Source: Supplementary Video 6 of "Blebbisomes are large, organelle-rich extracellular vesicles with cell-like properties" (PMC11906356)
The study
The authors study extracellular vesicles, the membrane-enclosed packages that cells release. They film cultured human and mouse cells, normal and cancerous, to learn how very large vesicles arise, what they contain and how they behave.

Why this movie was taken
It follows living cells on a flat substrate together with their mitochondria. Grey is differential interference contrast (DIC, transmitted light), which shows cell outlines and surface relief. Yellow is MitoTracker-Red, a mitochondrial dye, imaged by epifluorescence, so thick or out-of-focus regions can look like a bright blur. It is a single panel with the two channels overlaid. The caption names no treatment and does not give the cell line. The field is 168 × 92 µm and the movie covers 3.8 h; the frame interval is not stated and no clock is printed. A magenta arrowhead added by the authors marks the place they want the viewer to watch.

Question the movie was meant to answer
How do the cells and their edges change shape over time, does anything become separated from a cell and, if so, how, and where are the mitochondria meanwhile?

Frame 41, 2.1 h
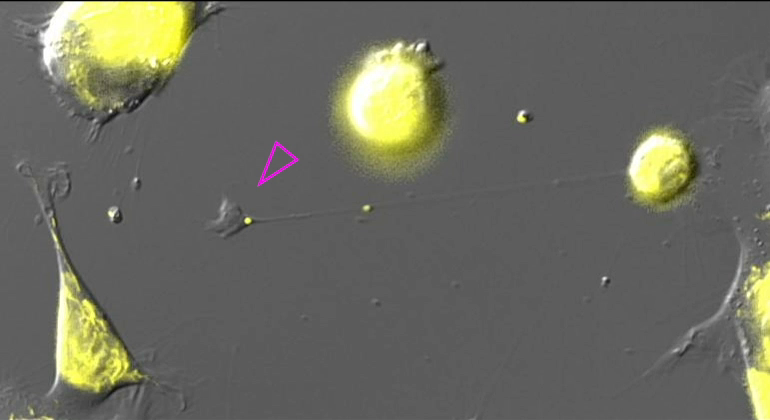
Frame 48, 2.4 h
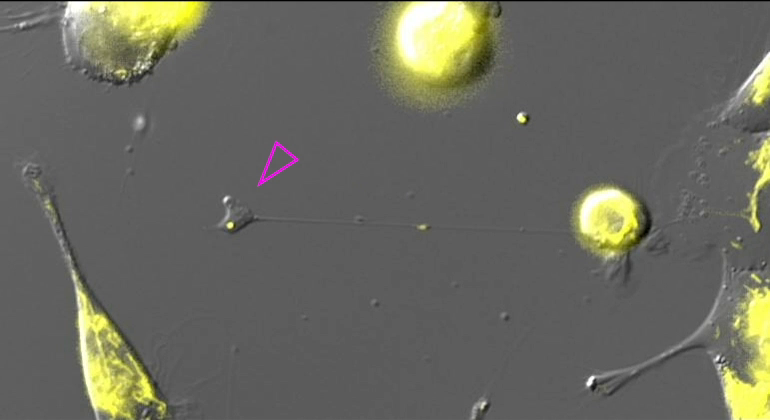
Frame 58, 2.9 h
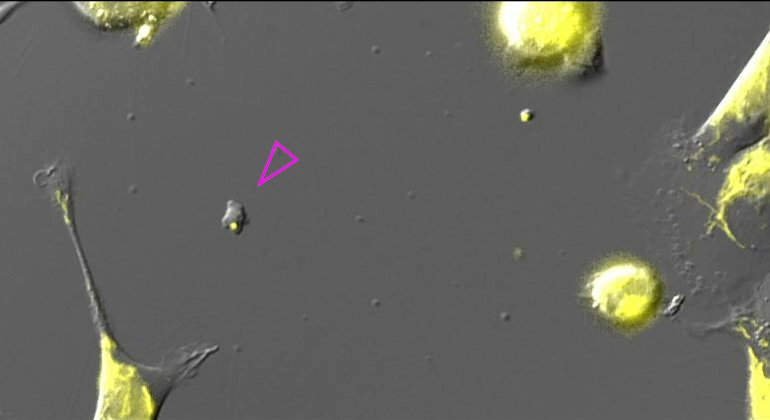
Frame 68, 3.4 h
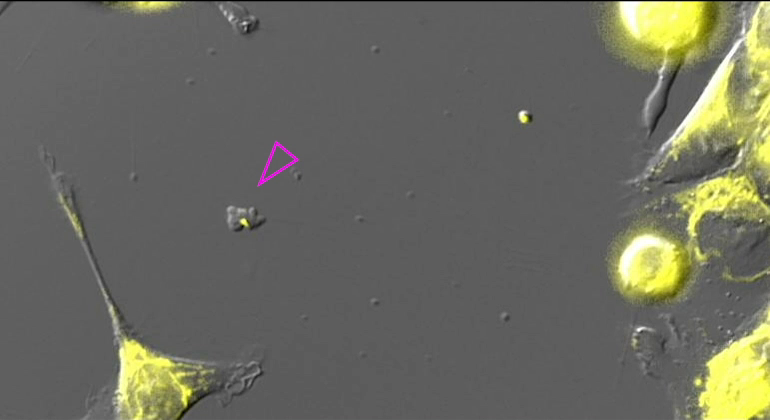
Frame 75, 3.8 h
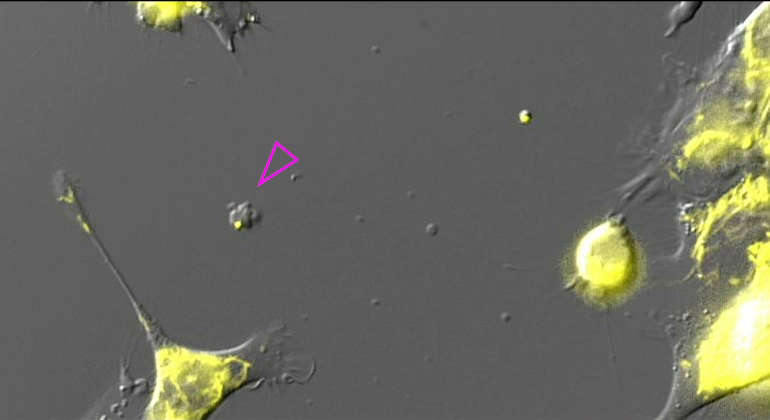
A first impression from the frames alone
A small piece of cytoplasm without a visible nucleus switches from ruffling to repeated rounding and blebbing as its tether fades. Seen: up to about 2.4 h the foot has a pointed corner toward the tether and thin ruffles. From 2.6 h it loses the corner, rounds to about 5 µm, blebs, spreads to about 8 × 6 µm and blebs again, always at the same anchorage and always with a labelled dot. Known: blebbing normally needs cortical actomyosin contraction and therefore ATP. Inference: falling tension may release the switch, and the piece may run its own contraction cycle. The foot begins to change while the tether is still faintly visible, so independence may start before the break. Injury or dying could also cause blebbing.

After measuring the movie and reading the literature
Left-behind cell piece rounds while probably still tethered
In one filmed event, a piece of cell left behind on a thin thread rounds up and becomes lumpy, and in four of the next eight images a very faint line still points from it to the parent cell.

What is missing comes first. This movie holds one event and nine distinct images after 2.35 h, about 10 min apart. It has no marker for myosin, viability or membrane continuity, so the first reader's contraction cycle and tension trigger cannot be tested here.

A migrating DKO-1 cell leaves an adherent foot, with a few mitochondria, at the end of a thin tether. The shape change is real. The background does not drift. The foot loses its tether-facing corner between frames 48 and 51 and shrinks from about 54 to 38 um2 between 45 and 58; circularity reaches 0.89 at 61, although not monotonically. Clear lobes appear in 3 of 9 images, 65, 68 and 75. Rounded, it is about 7 um across, not 5. Its MitoTracker signal persists.

By eye the tether vanishes at 51. After background subtraction, a line between foot and cell is found in 4 of 8 later images (51, 55, 61, 65), at 1.24-2.07 against 0.63-0.77 for displaced origins; the visible tether at 48 gives 4.75. A search not told where the foot is picks the same lines. Against this, 58, 68, 71 and 75 give no accepted line, the lines run 2-6 px above the foot's centre, bead alignment also occurs on a null line at 75, and an earlier scan was unconvincing. Only image 65 joins clear lobes to a detected line. So rounding before tether loss is probable; blebbing before tether loss is weaker. A stub or new retraction fibre could explain part of it.

Of three other formation events, Video 4 agrees: the piece is lumpy while a broad stalk remains. The two in Video 5 do not: one is compact about when its tether goes and lobed later, the other stays a spindle long afterwards. That makes 2 of 4 in all. Migrasomes do not bleb (1 movie), and one foot on a thick stalk in this field keeps ruffling.

The source paper reports the main event: Fig. 1e is this object, and the text gives retraction, nanotube, severance and contractility-dependent blebbing after release. Myosin IIB knockdown lowers production in another line. Cut anucleate fragments of Dictyostelium and leukocytes bleb, and partial adhesion loss drives rounding. In the passages read I found no timing of blebbing against severance; Extended Data Figs 1 and 9 were not opened.

Verdict: ordinary blebbisome formation, with one modest, unproven refinement: in some events the change may begin before the connection is lost.

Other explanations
1. Severance between frames 48 and 51 triggers the switch; the later faint line is a stub, a substrate fibre, or a new retraction fibre of the parent cell. For: line contrast falls from 4.75 to 1.81 in the interval in which the corner is lost; no accepted line at 58, 68, 71, 75; Video 5 field 1 is compatible. Against: the line reaches the near-foot segment at 51, 61 and 65, its angle changes between images, and in Video 4 lumps appear with the stalk visible. Probability 0.35.
2. Falling tether tension releases the foot (first reader). For: the tether was straight and swung with the cell at 31-48 and the corner goes as contrast falls. Against: the line is still straight where detected; in Video 5 field 3 loss of the cell-side tether was not followed promptly by blebbing. Tension not measured. It overlaps 1 and the best explanation; 0.25 as main trigger.
3. Injury or dying. Against: MitoTracker signal stays and shape keeps changing for 1.3 h. Not excluded: no viability or annexin marker, and dye retention is not a viability test. Probability 0.1.
4. Ruffles that look like blebs at 10-min sampling: possible for 51-58, unlikely for 65-75; 0.15 for the whole sequence.
5. Drift, splicing, bleaching: excluded as cause of the shape change. Defocus may explain the dim label at 61 and part of the tether fading.

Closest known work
Nearest: PMC11906356 (opened; source), the same object, with retraction, nanotube, mitochondria and blebbing. Next: PMC4552846 (opened): anucleate fragments of Dictyostelium and human leukocytes cut by needle bleb; myosin II is needed in Dictyostelium and microtubule loss precedes blebs. It differs by an abrupt cut, with no surviving tether. PMC10165398 (opened): partial adhesion loss triggers actomyosin remodelling and rounding in whole cells, under conditions chosen to avoid blebbing. PMC12540046 (opened): blebbisome commentary, no timing data. Abstract only: PMC12341899, PMC12528690. Left as new: only the order, shape change before loss of the connection, probable in 1 event and seen by eye in 1 other.

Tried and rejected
Contraction cycle: not testable with nine images. 'Severed at 2.4-2.5 h' from visual disappearance: no longer secure after the background-subtracted search, but not excluded. First line scan: insensitive after 48, replaced. Lines at 58, 68, 71, 75: 58 slightly above its null with opposite sign, the rest at or near null; not counted, so the break time is unknown. Dark dash beside the foot at 68: not counted. Bead alignment: downgraded, since it also occurs on a null line at 75. Dye loss as a sign of death: no loss, but an overlay cannot show membrane potential.

